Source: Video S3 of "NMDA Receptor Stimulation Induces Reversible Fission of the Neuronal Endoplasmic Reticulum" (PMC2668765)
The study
The authors examine the structure and continuity of the endoplasmic reticulum (ER) in living mouse hippocampal neurons, in primary culture and organotypic slices, and test how glutamate receptor stimulation affects them. They use confocal imaging, fluorescence recovery after photobleaching (FRAP) and electron microscopy.

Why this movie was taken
It is the treated counterpart of a FRAP recording from an untreated neuron. It shows a CA1 neuron in a hippocampal slice from a Thy1-RedER transgenic mouse (line 18). Red is RedER, a DsRed2 protein targeted to and retained in the ER lumen. 100 µM glutamate was added 5 min before recording. The white rectangle marked "FRAP ROI" is the area bleached by the laser, after the 5th frame (t = 24 s in the caption); FRAP regions in this study were placed on dendrites. Single panel, 30 frames; the printed clock runs from 0.0 to 187.7 s (caption: collected at 0.2 Hz). Scale bar 10 µm.

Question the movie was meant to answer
After bleaching, does ER fluorescence in the marked region of a glutamate-treated neuron return, and if so how fast and how far?

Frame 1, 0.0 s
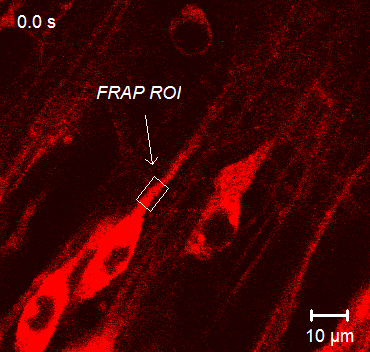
These CA1 pyramidal neurons carry RedER inside the ER lumen, so the signal maps the organelle. ER packs the cytoplasm of each soma, is excluded from the nucleus, which shows as a dark hole, and runs up the process leaving the soma, probably the apical dendrite. In healthy neurons the ER is known to form one connected network of sheets and tubules that stores Ca2+ and carries lumenal proteins far from the soma. RedER can diffuse along that lumen, so bleaching a short dendritic stretch tests its connections: unbleached protein should flow in from both sides if the lumen is open, and stay out if the ER has broken into separate compartments.

Glutamate has been on these cells for about 5 min. It opens NMDA and other glutamate receptors, and the resulting Ca2+ load is a plausible trigger for ER fission. Before the bleach, RedER still runs from the soma through the marked proximal dendrite and beyond without obvious beads or gaps. That does not show that the lumen is open, because closely packed vesicles would blur together at this resolution, and the signal is saturated in the soma and much of the marked stretch. The bleach has to settle it.

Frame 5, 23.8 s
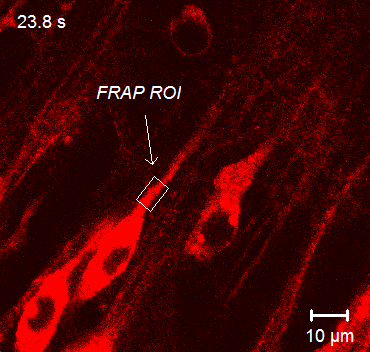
The ER holds steady over these last 24 s before the bleach. RedER still runs without a break from the soma through the marked dendrite and beyond, and the dendrite neither beads nor swells. In the neighbouring neuron, two dense RedER clumps beside the nucleus also stay put; they are probably stacked ER or aggregated DsRed2.

If glutamate is breaking up the ER, then at this resolution no visible step of it falls in this interval. Fission may have finished in the 5 min before recording, may be too fine to resolve, or may not have happened.

The steady signal also gives the baseline for the test: ordinary scanning causes no obvious loss of RedER, though saturation could hide a small decline in the brightest parts. A sudden loss confined to the marked stretch can therefore be attributed to the bleach. A later return would most likely be RedER moving in from unbleached ER, although fluorescent proteins can also slip out of a reversible dark state without moving (PMC4169462).

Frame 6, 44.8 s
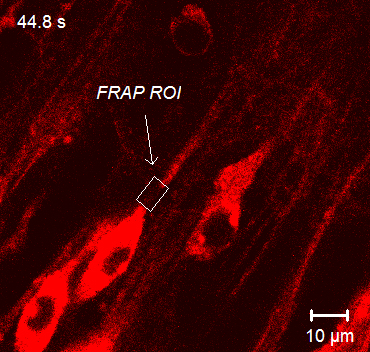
The laser has destroyed RedER fluorescence in the marked dendrite, leaving less than a tenth of it while the soma and distal dendrite stay bright. This is photochemical loss: the ER itself is presumably still there, filled with dark RedER. The clock jumps 21 s where pre-bleach frames came about every 6 s, so the bleach probably took up much of the gap and this is probably the first frame after it.

The flanks already carry information. With an open lumen, a bleach lasting seconds should blur the edges of a stretch only several micrometres long and drain fluorescence from the dendrite on either side. In the untreated neuron of this study, the first frame after a shorter gap already shows almost half the signal and no sharp edge. Here RedER stops abruptly near both borders, with only a slight tip inside the distal one. The distal dendrite does dim by roughly a fifth next to the border, fading over about 6 µm, so either some RedER was exchanged during the bleach or stray laser light reached it. The sharp edges hint at restricted exchange, as fission would produce, but saturation on the somatic side could hide depletion, and the time since bleaching ended is unknown. Whether signal returns will decide.

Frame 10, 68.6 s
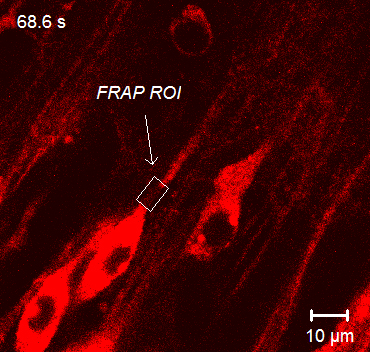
The bleached dendrite regains only a trace of RedER signal in the 24 s since the last note, so the ER lumen here behaves as nearly closed. Signal along the dendrite creeps from about 8% to about 13% of its pre-bleach level. The narrow strips at the two borders regain a little more, which could be mixing over a micrometre or less. The soma and distal dendrite stay bright, both borders remain abrupt, and the small tip at the distal border has not clearly advanced.

The stretch is about 8 µm long. In the untreated neuron, refilling of a similar stretch fits diffusion at roughly 0.5 µm²/s, which would have returned about nine-tenths of the lost signal here by now. The likeliest reading is that glutamate-driven Ca2+ entry has split the ER into separate compartments, each keeping its own bleached or unbleached protein. The untreated neuron shows that RedER is not immobile by nature and that bleaching need not close the lumen. RedER immobilised by glutamate, or damage from what may have been a longer bleach, would still look the same.

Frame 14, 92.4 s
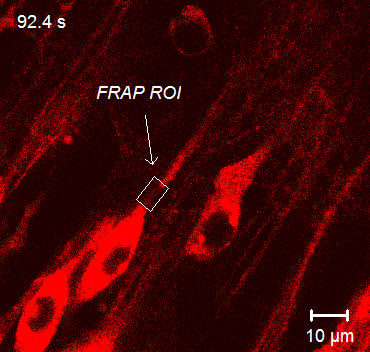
The bleached dendrite is still largely cut off from its ER supply: almost 48 s after the first post-bleach frame, it has regained only about 8 or 9% of the lost signal. The faint RedER signal along its path is rising, but slowly, and the centre gains about as much as the parts nearer the borders. The short tip at the distal border holds its place, and the soma and distal dendrite remain bright.

The added time mainly weakens the idea of an open lumen with merely slow flow. At the rate seen in the untreated neuron, even the centre should by now be almost fully refilled. A fivefold slower rate should still have returned more than half the signal and visibly softened both borders, yet they remain abrupt. Exchange is therefore probably nearly blocked, as expected if the ER has split into separate compartments. Nor is there a sign of these compartments rejoining while glutamate presumably remains present. The slow gain without an advancing front is not what a leak from the ends should look like; slow recovery of darkened DsRed2 in place is one possibility. Glutamate-induced immobilisation or laser damage is not excluded by this recording.

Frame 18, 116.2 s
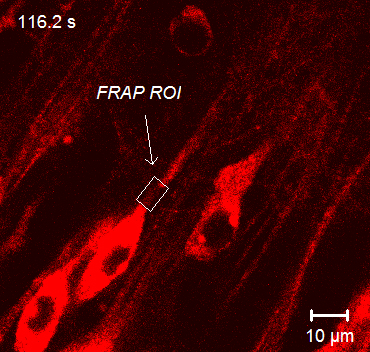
The ER in the bleached dendrite stays nearly isolated: about 71 s after the first post-bleach frame, only about a tenth of the lost RedER signal has returned. The weak signal along the dendrite's path has continued its slow climb, to about 18% of the pre-bleach level, while the tissue beside it stays almost flat. The climb does not spread in from either border, so it is probably not free flow along the lumen.

The dense ER of the soma still ends abruptly at the border, and the short distal tip has not advanced. No bright RedER-filled fragment visibly crosses into the gap either. If glutamate has split the ER, the pieces therefore appear to stay near where they formed, probably because they are too large or too tethered to move far through crowded cytoplasm in a minute. Such fragments would share lumenal proteins and Ca2+ far less freely along the dendrite: in cultured human neurons, ER fragmented by other means showed about 75-fold lower lumenal protein mobility and slower Ca2+ refilling (PMC13317608). This movie does not measure Ca2+.

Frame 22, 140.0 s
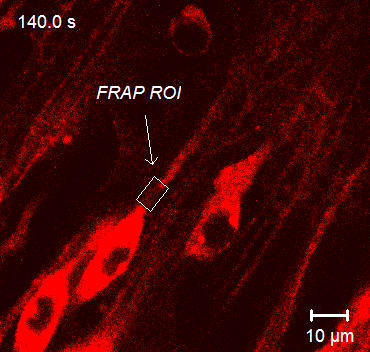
The ER of the bleached dendrite remains largely cut off, about 95 s after the first post-bleach frame. Its faint signal has edged up to about a fifth of the pre-bleach level without spreading inward; the distal tip stays short, and somatic RedER still stops abruptly at the border.

The failure to refill quickly also argues against the ER simply having ruptured. RedER spilled into the cytosol should spread along the dendrite whether or not the ER was connected, and would have filled much of the bleached stretch by now. Instead the soma stays densely filled around a dark nucleus, although a DsRed2 tetramer is probably too large to enter the nucleus easily, so the nucleus alone is weak evidence. If glutamate has divided the ER, the pieces have therefore probably resealed and kept their contents, as membrane fission would produce. The soma also shows no obvious swelling or loss of RedER over this interval, so the block is not accompanied by visible collapse of the cell.

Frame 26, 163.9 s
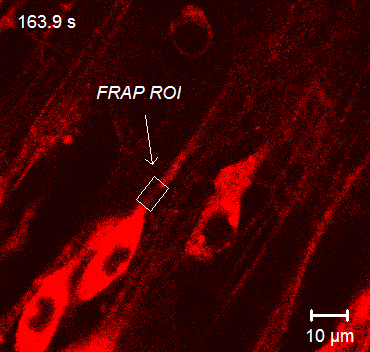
The ER of the bleached dendrite stays nearly isolated for another 24 s, about 119 s after the first post-bleach frame. The faint RedER signal along its path gains little in this interval, to slightly over a fifth of the pre-bleach level, and no front advances from the soma or the distal tip.

Where the signal stops hints at how finely the ER is divided. The laser cut across the dendrite at arbitrary places, yet the unbleached RedER still ends close to those cuts. A few widely spaced breaks would leave long open compartments straddling each border, in which bleached and unbleached RedER would mix and smooth the edge. If fission is the cause, the breaks near the borders are therefore probably closely spaced, with pieces of roughly a micrometre. That fits another neuron in this study, thinner and better resolved, whose dendritic ER broke under glutamate into beads about 1.3 to 1.6 µm apart. The estimate is firmer on the distal side, since saturation could hide a gradient toward the soma. Immobilised RedER would also preserve sharp edges, so this spacing depends on fission being the right explanation.

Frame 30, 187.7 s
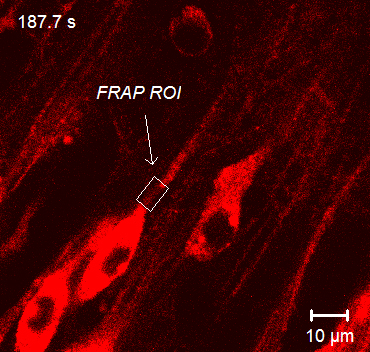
The ER of the bleached dendrite ends the recording still largely cut off, about 143 s after the first post-bleach frame. Its faint RedER signal has climbed from about 8% to about 24% of the pre-bleach level, yet no front spreads in from the soma or the distal tip. For the question this movie was meant to answer, about a sixth of the lost fluorescence returns, at roughly 0.1% per second and without reaching half. Saturation before the bleach makes that fraction more likely too high than too low. The untreated neuron regained about half of its eventual recovery in 6 s and levelled off near 80% of its starting signal.

RedER still fills the soma and distal dendrite, so the supply has not run out; protein is mostly failing to cross. ER that looked continuous before the bleach thus behaves as separate compartments, most likely through fission during the glutamate exposure. In another neuron of this study, glutamate visibly broke the dendritic ER into beads within about 1.5 min, and they fused again after the NMDA receptor blocker MK-801 was added; this movie tests neither receptor dependence nor reversal. The untreated neuron argues against permanently immobile RedER and weakens laser damage as an explanation; electron microscopy could show the breaks directly.

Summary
The ER of these CA1 neurons stores Ca2+ and carries lumenal proteins from soma to dendrite. RedER sits in its lumen, so refilling after a bleach tests whether that lumen is open. After about 5 min in glutamate, the ER still looked unbroken along the proximal dendrite and held steady from 0.0 to 23.8 s. By 44.8 s, the first frame shown after the bleach, an ~8 µm stretch had gone dark while the soma and distal dendrite stayed bright. Through 187.7 s its signal crept up along the whole stretch, but no front of RedER spread in from either side, and both borders stayed abrupt. The likeliest explanation is that Ca2+ entering through glutamate receptors had already triggered ER fission, leaving resealed pieces that keep their own contents and hardly exchange lumenal protein. Neither Ca2+ nor ER membrane was imaged, so the trigger and the fission are inferred. No rejoining was seen, and the neuron did not visibly swell, bead or collapse.

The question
ER fluorescence returns slowly and incompletely: from about 8% of the pre-bleach level at 44.8 s to about 24% at 187.7 s. That is about a sixth of the loss in 143 s, roughly 0.1% per second, without reaching half. Saturation hides the true baseline, so the fraction is probably an overestimate. The untreated neuron regained about half of its eventual recovery in 6 s and levelled off near 80% of its starting signal; its refilling fits diffusion at about 0.5 µm²/s. If all the recovery here were diffusion, it would be some 200 times slower. The 0.0, 44.8 and 187.7 s frames show this best. The movie clearly shows the lack of substantial recovery but only partly explains it: fission, RedER immobilised by glutamate and laser damage could look alike. The untreated recording argues against RedER being immobile by nature, but it is one neuron, with a shorter gap for the bleach (10 s against 21 s).

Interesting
1. Unbleached RedER ends abruptly near arbitrary laser cuts. If fission is the cause, the pieces are probably about a micrometre long; in another neuron of this study, glutamate left beads about 1.3 to 1.6 µm apart. Moderately sure on the distal side, less toward the saturated soma. Test: serial-section or volume electron microscopy, or unsaturated bleaches of different lengths.

2. The slow rise is real but appears throughout the stretch, with the centre gaining about as much as the whole, and without an advancing front. Diffusion this slow from the ends could not reach the centre in this time. It could mean DsRed2 leaving a reversible dark state, as fluorescent proteins can (PMC4169462), or slow arrival of mobile fragments. Sure of the rise, low confidence in the cause. Test: bleach an entire isolated stretch or fixed tissue to measure photochemical recovery, and follow longer recordings.

3. The dendrite neither beads nor swells visibly while ER exchange is blocked. ER division may therefore precede, or occur without, gross excitotoxic injury. Moderately sure for this neuron; the order is a guess. Test: image ER, a cytosolic marker and Ca2+ together from glutamate addition through washout, with and without NMDA receptor block.

